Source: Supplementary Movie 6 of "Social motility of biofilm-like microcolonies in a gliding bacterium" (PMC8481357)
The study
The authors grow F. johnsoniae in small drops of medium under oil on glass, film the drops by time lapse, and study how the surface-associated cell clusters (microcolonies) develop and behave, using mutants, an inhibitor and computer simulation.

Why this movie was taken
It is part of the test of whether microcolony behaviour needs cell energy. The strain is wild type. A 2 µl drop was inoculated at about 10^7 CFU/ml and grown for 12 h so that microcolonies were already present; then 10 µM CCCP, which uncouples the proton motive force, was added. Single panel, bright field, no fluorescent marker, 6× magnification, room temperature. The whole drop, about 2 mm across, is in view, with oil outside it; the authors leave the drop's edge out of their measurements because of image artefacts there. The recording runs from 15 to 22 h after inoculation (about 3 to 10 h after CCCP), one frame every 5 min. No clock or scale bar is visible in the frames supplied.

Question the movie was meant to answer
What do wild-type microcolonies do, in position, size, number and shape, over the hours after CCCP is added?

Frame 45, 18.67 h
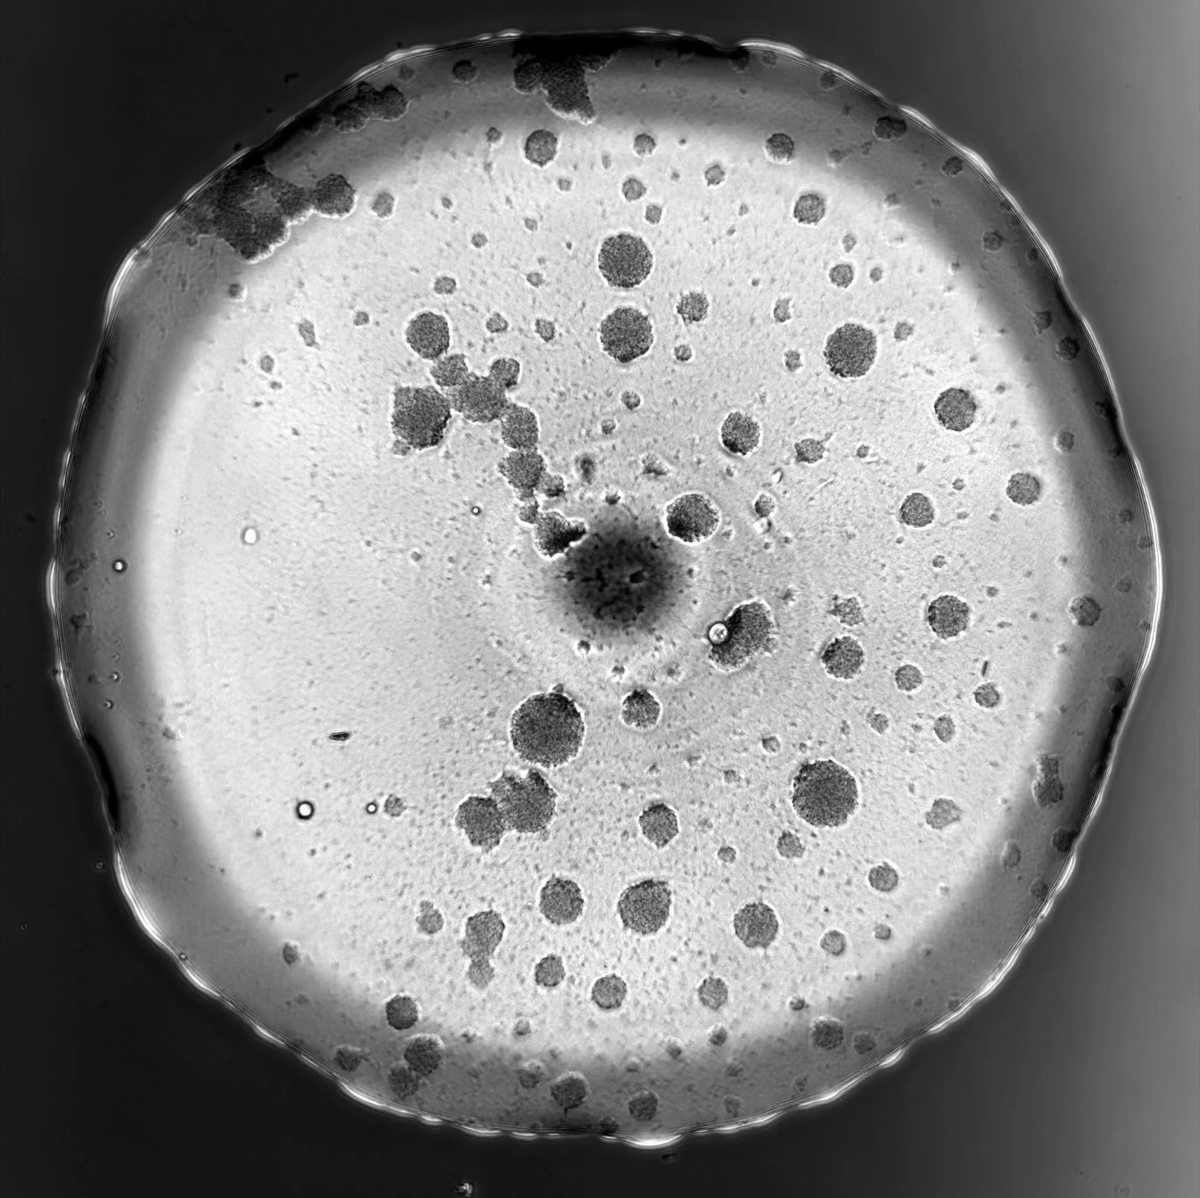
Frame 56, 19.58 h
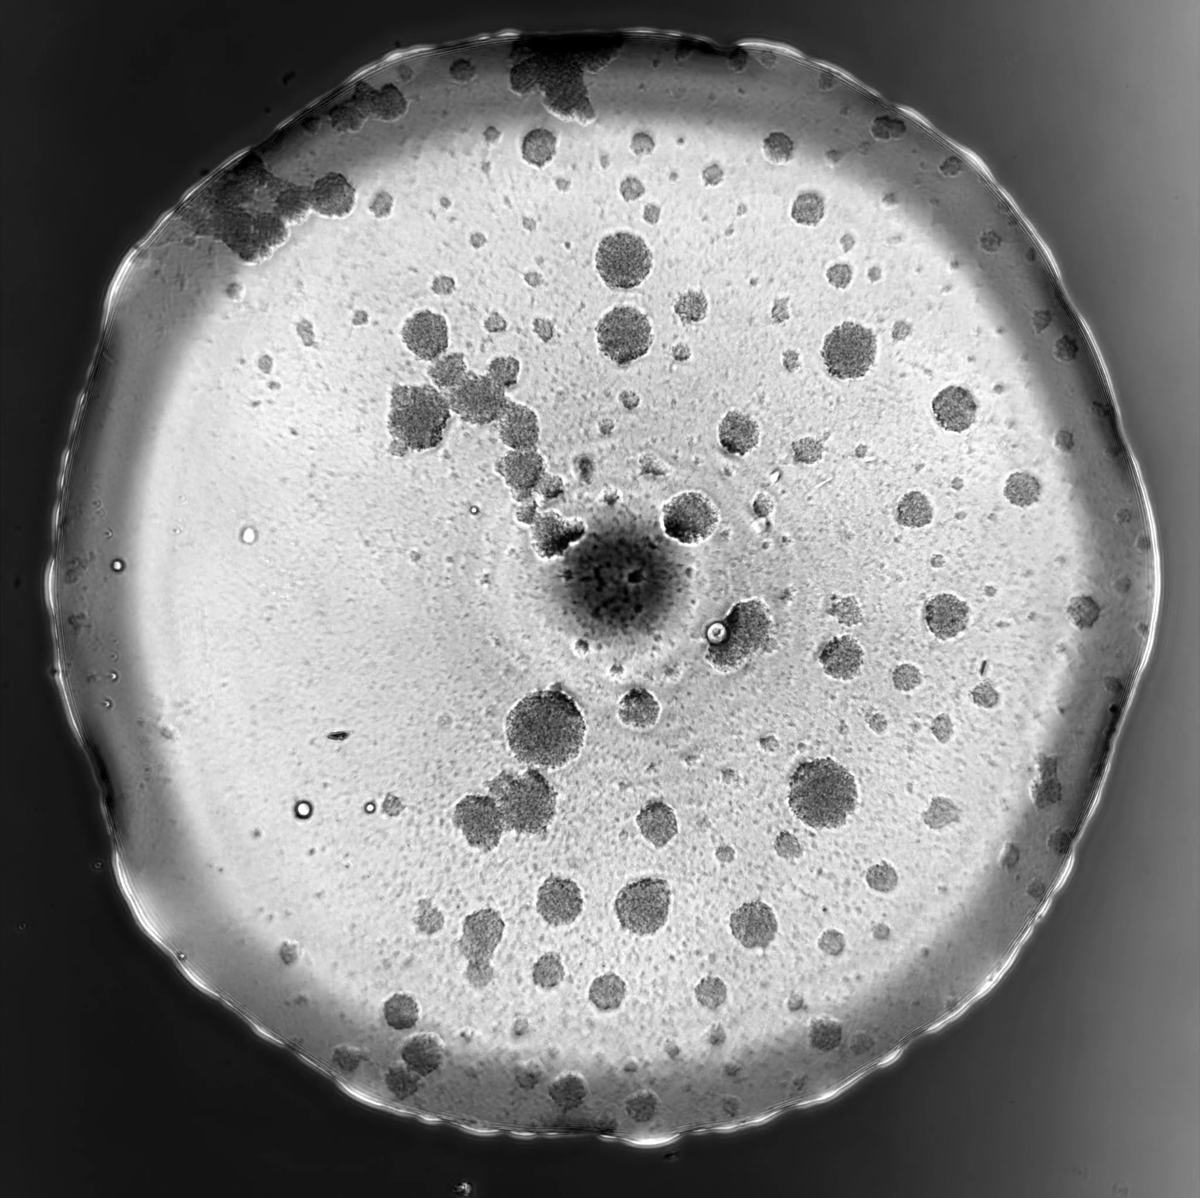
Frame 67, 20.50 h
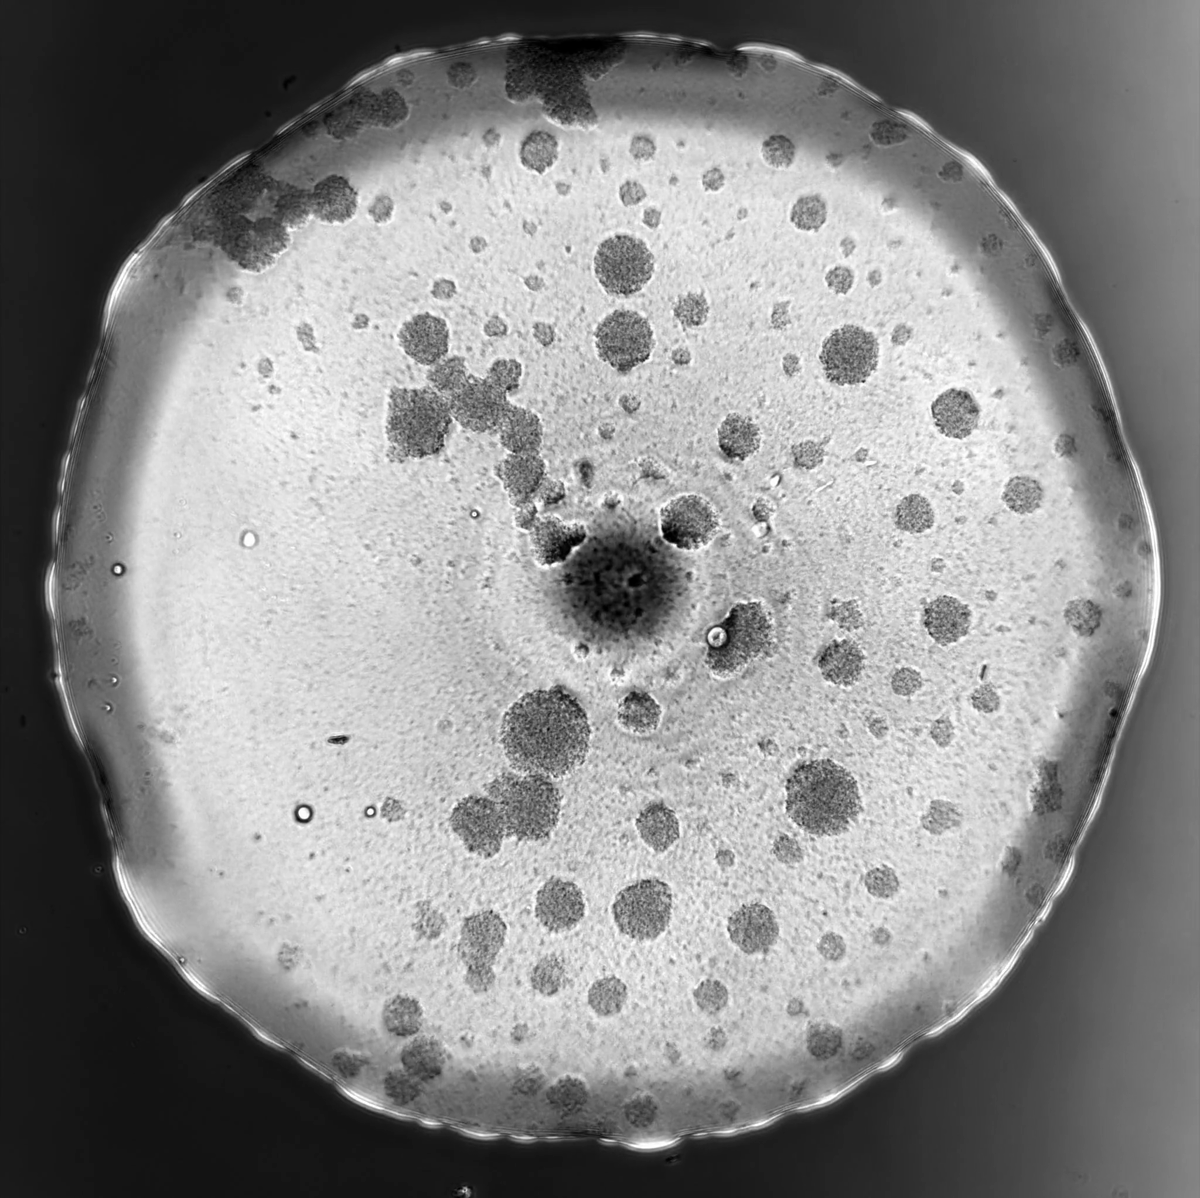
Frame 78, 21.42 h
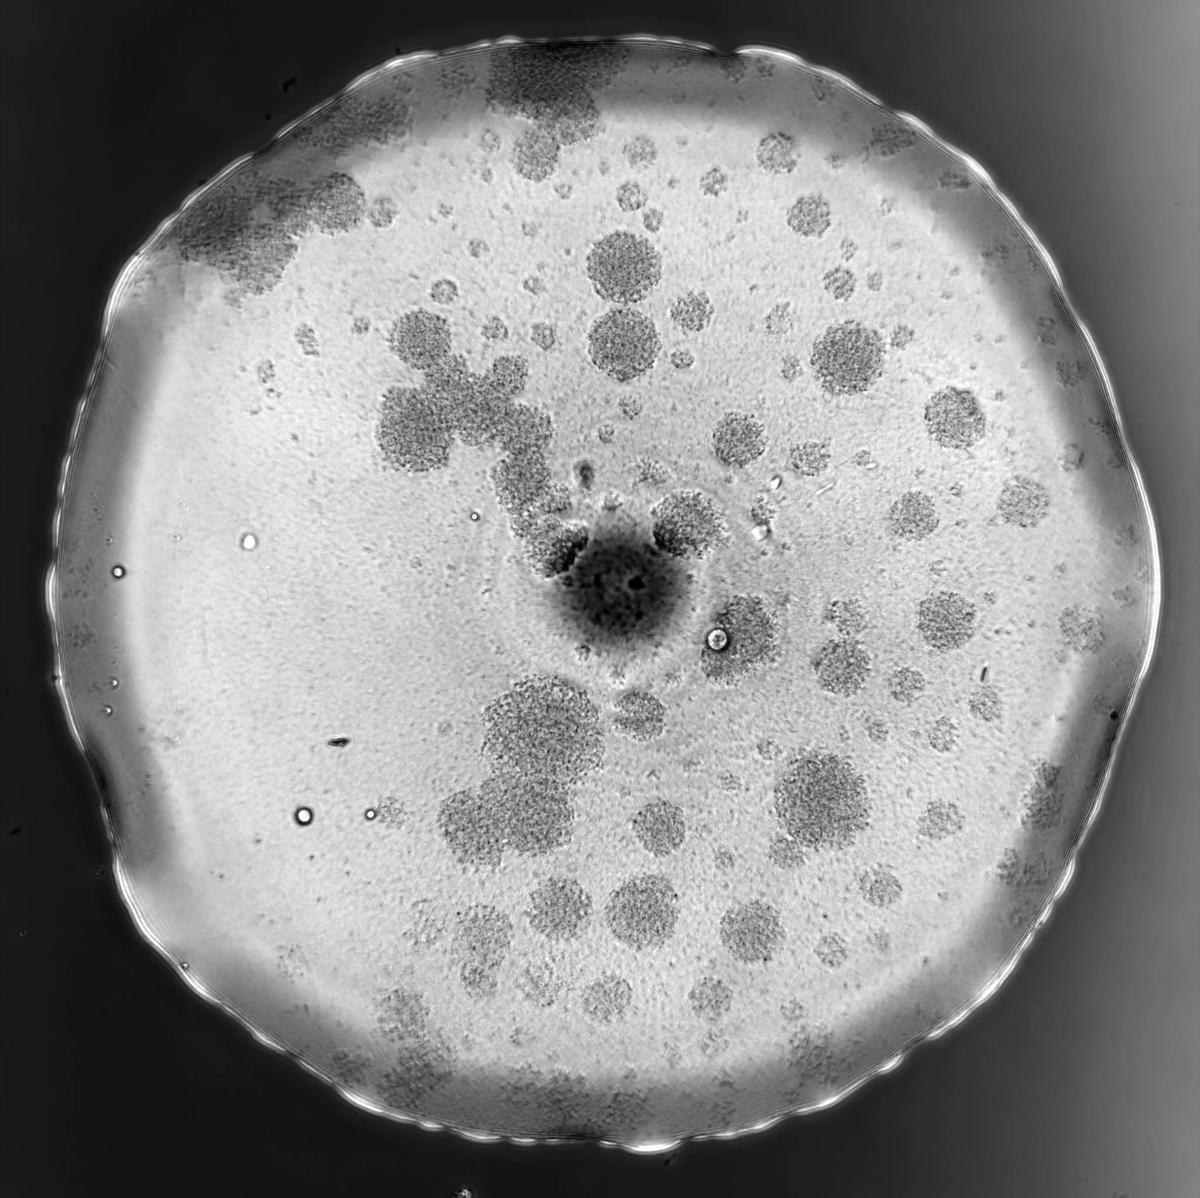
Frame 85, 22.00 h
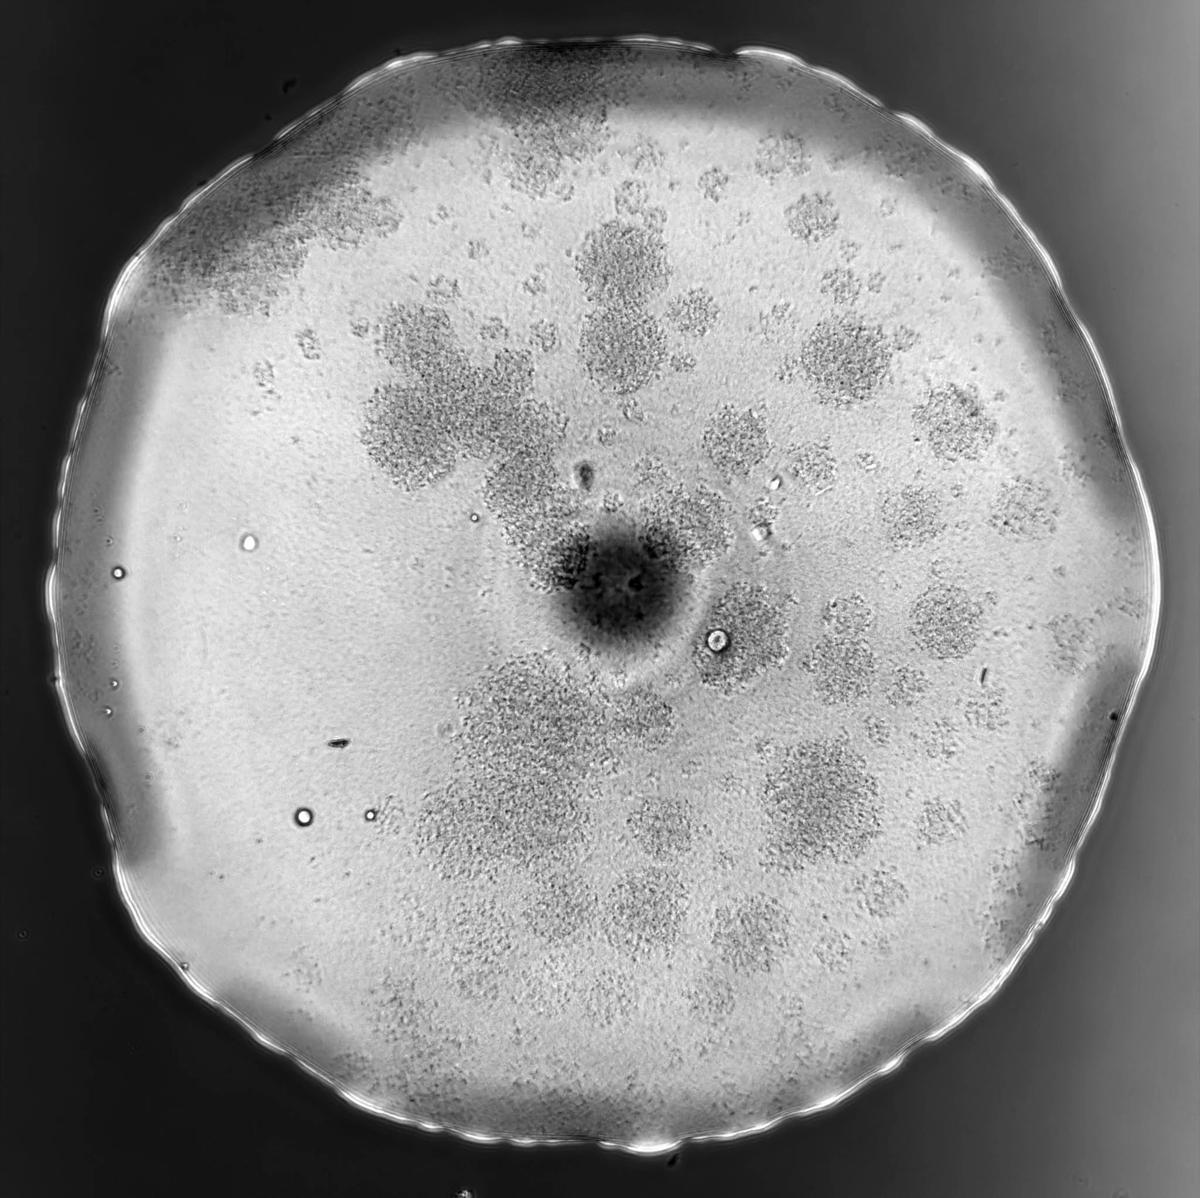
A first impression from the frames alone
The drop's optical profile changes during the hours when clusters disperse. The broad grey band inside the drop edge is nearly continuous early on. From about 20 h it thins and breaks into arcs, with the bright interior reaching the edge in several places by 21-22 h. The central dark disc becomes smaller and sharper-edged. The outline itself stays pinned. This suggests the oil-water surface is changing shape, either because the drop loses water (a lower contact angle) or because interfacial tension falls. Water loss would concentrate solutes and CCCP; a cell-made surfactant could lower interfacial tension and cell adhesion together. Either could be a shared trigger in treated and untreated drops. The notes do not consider this.

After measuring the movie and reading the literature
Drop's rim thins whether or not clusters disperse
The grey band inside the edge of the bacterial drop thins over hours in all five whole-drop movies measured, but it comes before, with, after or without the break-up of cell clusters, so it most likely reflects a slow change in the oil cover or drop shape and is unlikely to be what triggers dispersal.

What cannot be settled comes first: no cell-free drop, side view or oil-depth record was found, so the cause of the optical change is untested. The one test available, whether it goes with dispersal, came out against the first reader's trigger idea.

The rim change itself is real. In wild type with CCCP the inner boundary of the grey band moves from 0.835 to 0.907 of the drop radius while the outline stays fixed. A black fringe fades from the first frame, and thinning accelerates near 18.75 h, about two hours before clusters loosen. The disc claim is half wrong: its edge sharpens, but it grows from 41.7 to about 50 units in radius, mostly before 18 h.

Net thinning occurs in 5 of 5 whole-drop movies, but its timing is not tied to dispersal. Among four cluster-forming drops it leads once (main movie), roughly accompanies once (untreated wild type), mostly follows once and occurs without loss of the large clusters once. In untreated fjoh_0352 the clusters vanish between 18 and 21 h while the rim barely moves (0.860 to 0.865); it thins afterwards. In fjoh_0352 with CCCP, filmed over the same hours as the main movie, the rim follows almost the same curve (0.828 to 0.917), yet large clusters are whole at 22 h. The gldD drop has no clusters; its rim thins, reverses at 18-20 h and thins again.

I infer a slow change in the under-oil geometry. Water loss was my first choice because both CCCP drops show a thinner rim and larger disc, as a flatter dome might. Against it, water scarcely dissolves in FC-40 and drops under it are reported stable for days, while FC-40 itself evaporates (PMC5635017), and each well holds only 300 ul. In all three untreated drops the disc shrinks instead. Supplementary Fig. 3 shows the centre turning bright late in sprB strains that make no microcolonies, and once bright at 6 h, then dark at 9 h. That fits oil-surface or illumination geometry better than cell products. My cap estimate of 20-40% volume loss is therefore only an upper-level scenario.

The authors exclude the edge as artefact, and the montages in Figs 2b and 3a show the change without comment. The nearest work is the pinned-drop description in PMC5635017. What is left is a caution: film a cell-free drop and record oil depth before treating volume, dose or gas supply as constant.

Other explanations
1. Water loss, flatter drop (25% as main cause). For: both CCCP drops have thinner rim and larger disc. Against: water solubility in FC-40 <7 ppm and drops 'stable for days' under it; in 3 of 3 untreated drops the disc shrinks instead. A spherical-cap estimate gives 20-40% loss in 7 h if this were the only cause, but depends on an unknown start volume and ignores buoyancy and the oil surface; it is not a measurement.
2. Scattering or absorption by growing or released cells (15%). For: released cells blur the rim at 21-22 h. Against: fringe loss starts hours earlier; in Movie 4 clusters vanish with little rim change until later.
3. Cell-made surfactant (8%). For: F. johnsoniae biosurfactant was compared between strains, data not shown (PMC10936215). Against: lower tension hardly changes the angle of a small pinned drop of fixed volume (established physics); outline does not spread; no tie to dispersal. Not assayed here.
4. Display, focus or exposure drift (5%). Against: three scaled thresholds agree.
5. Other (2%).
Separate question, rim-linked change as the trigger of dispersal: about 4%. Lead fits 1 of 4 cluster-forming drops clearly; 2 of 4 speak against it (Movies 4 and 8), 1 is ambiguous.

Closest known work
PMC5635017 (opened at keywords), nearest: media drops pinned under FC-40. Same: fixed footprint, spherical-cap shape, contact angle changing with volume, FC-40 itself evaporating. Differs: reports drops stable for days and no rim-optics time course in the passages read. 
PMC10936215 (opened at keywords): F. johnsoniae zorbs under FC-40 with 1.5 ml oil; biosurfactant comparison not shown; no drop-shape result in passages read.
PMC11072716 (opened at keywords): drop contact line imaged through the drop and modelled to give contact angle; sliding drops, no bacteria.
Abstract only: PMC10065773 (osmolality in under-oil culture droplets); PMC8981459 (oxygen in under-oil culture).
Left as new: only that rim optics in these published movies drift over hours and are not locked to dispersal.

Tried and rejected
Brightest-edge radius without registration wandered 444-457; replaced by a drift-corrected or fixed outline. Loose-threshold disc area merged with clusters; redone with cluster-free sectors. Two scripts stopped early; the missing movies were rerun. Total internal reflection as source of the black fringe dropped, because FC-40 has a lower refractive index than water (established knowledge). My first draft favoured water loss; checks moved weight to the oil cover and added Movie 4 as a second counterexample. Six searches found no report linking drop shape to F. johnsoniae dispersal.

